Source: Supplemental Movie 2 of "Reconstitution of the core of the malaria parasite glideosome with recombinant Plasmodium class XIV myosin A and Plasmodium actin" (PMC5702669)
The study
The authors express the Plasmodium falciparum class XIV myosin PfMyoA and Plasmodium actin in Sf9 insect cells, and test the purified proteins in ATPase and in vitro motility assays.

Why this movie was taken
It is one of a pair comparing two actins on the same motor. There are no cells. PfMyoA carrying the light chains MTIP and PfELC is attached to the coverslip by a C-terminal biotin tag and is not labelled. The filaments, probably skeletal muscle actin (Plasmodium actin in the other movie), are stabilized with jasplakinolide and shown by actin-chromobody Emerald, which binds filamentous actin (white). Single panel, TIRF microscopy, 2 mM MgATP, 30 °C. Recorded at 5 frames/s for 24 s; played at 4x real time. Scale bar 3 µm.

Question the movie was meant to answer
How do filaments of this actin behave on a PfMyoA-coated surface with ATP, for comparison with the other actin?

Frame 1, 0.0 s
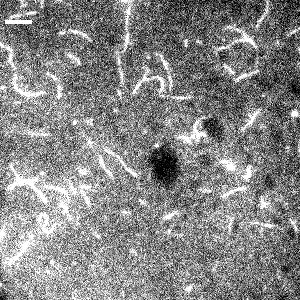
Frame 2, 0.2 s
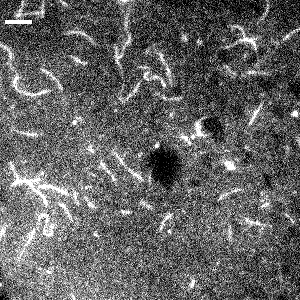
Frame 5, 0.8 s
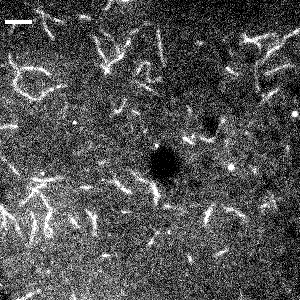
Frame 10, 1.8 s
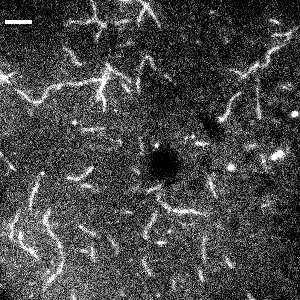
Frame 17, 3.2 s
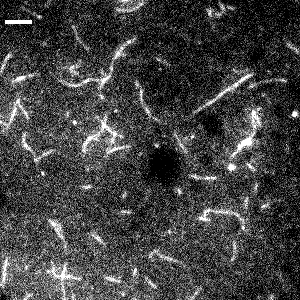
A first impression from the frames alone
One small surface site repeatedly coils different filaments, then lets them go. Seen: small rings or figure-eight coils lie at nearly the same place at 0.0-0.6, 8.6-10.2, 13.0-21.2 and 23.8-24.0 s. Between episodes the site looks empty or filaments run straight, so these are different filaments and not one stuck ring. No bright fixed spot marks it. Inference: an invisible feature, such as a patch of tightly binding heads, a motor-poor patch or a surface defect, stalls the leading tip while active heads behind keep feeding actin in. Random crossing jams should not recur at one place. Filaments also pass without coiling, so capture is probabilistic.

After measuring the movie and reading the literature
One stuck spot repeatedly snags and coils filaments
In one movie of a glass-surface test of the malaria motor myosin A, actin filaments coiled into loops about 1 µm wide on four visits to one small spot and then moved off; a faint immobile speck lies there, possibly actin held by faulty motors, although chance clustering is not excluded.

Two limits come first. The cause cannot be tested from these movies, because motors are unlabelled. And when loop detections are merged into true visits, random placement in busy areas gives as strong a cluster often enough (p 0.23-0.90). Counting pieces of visits separately gives p as low as 0.0003, but those pieces are not independent.

What is seen is clear. At one lower-left spot, filaments form loops or figure-eights about 1 µm across on four visits: frames 1-6, 41-55, 65-108 and 117-121. The first three end within the movie; the last does not. Filaments cross without coiling in at least three other stretches, so about four of seven encounters produce coils. The site has a detected loop in 16 frames, the most in the field, and the longest filament occupancy, though a crowded junction comes close.

The first reader's statement that nothing marks the site is wrong. A dim fixed speck lies at its right edge, clear from about frame 13 onward and uncertain before. In three of four visits the arriving front lies near it; the arrival of the fourth was not filmed. In one visit the front stays there for about 0.8 s while a bulge grows behind it, as expected for a snagged tip with motors still pushing. The tip is not held throughout: in frames 46-51 the loop moves to another lobe.

The likeliest cause is ordinary: motors that hold actin despite ATP. The paper's filmed comparison left out the wash with unlabelled actin used elsewhere to block them, although such myosin had been spun out beforehand. In the other movie one filament coils at a stub and leaves it. A second main-movie spot holds a short filament for several seconds. But a speck is not sufficient: among 14 other fixed spots at least as bright, eight had no loop event and six had one each, and about 5% of positions lie this close to such a spot by chance.

The source paper reports only speed and good motility; no coil appears in Figures 1, 5 and 6 or the supplement. Pinning of actin by defects or inactive motors, with spirals and beating, is established (nearest opened paper PMC12056559; microtubules), and dead heads are a known obstacle. What remains is one spot in one movie with repeated coiling and release. Different filaments are likely but unproved. This matters for assay quality and is not evidence of new parasite or motor biology.

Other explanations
1. Chance crossings and jams in a busy place (about 20%): for, visit-level p 0.23-0.90, the tangle at frames 83-92, and the junction with 33-frame occupancy; against, coils at 69-75 and 94-99 stand alone.
2. Motor-poor patch or surface relief without dead motors (about 12%): for, dark patches and fixed lanes used by many filaments; against, the fronts meet a speck, not a dark hole.
3. Same filament throughout (about 3%; within C plausible): coil-free gaps at 13-27, 56-64, 109-116 and fresh arrivals in B, C, D argue against; return of one filament is not excluded.
4. Fixed figure-eight track (about 4%): lobes recur only roughly.
5. Image artefact, drift or repeated frames (about 1%): fixed spots stay sharp; frame differences are steady.

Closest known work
Nearest: PMC12056559 (opened, passages). Simulations of actin pinned at one end; it states that surface defects or inactive motors pin filaments and cause spiralling, swirling and beating, citing Bourdieu et al. 1995 (not read itself). Same: actin, pinning, spirals. Different: permanent pin.
PMC9719553 (opened, passages): gliding microtubules pinned by defective kinesin or dust spiral or fishtail. Same mechanism, other motor and filament.
PMC6494787 (opened, passages): dead myosin heads obstruct sliding and blocking actin raises the motile fraction; coils not in the passages read.
PMC1282154 (Winkelmann 1995): not available.
Left as new: only that one spot in one PfMyoA movie hosted coils on four visits, with release. Not found in the passages read, and expected from weak pinning.

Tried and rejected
Against the reading: visit-level clustering (p 0.23-0.90); other fixed spots rarely host loops; an orientation-coherence map ranked the site second, behind a stuck bright particle at (211,283); a crowded junction nearly matches its occupancy; the other movie has no recurrent site.
Other limits: the loop detector splits visits and misses D; most detected holes elsewhere that were inspected are crossings of several filaments. Ring rotation could not be followed, since at the published ~3.1 µm/s a filament moves about 6 px per frame, a large part of a loop.
Not tested: speck identity, dead motors, motor density.

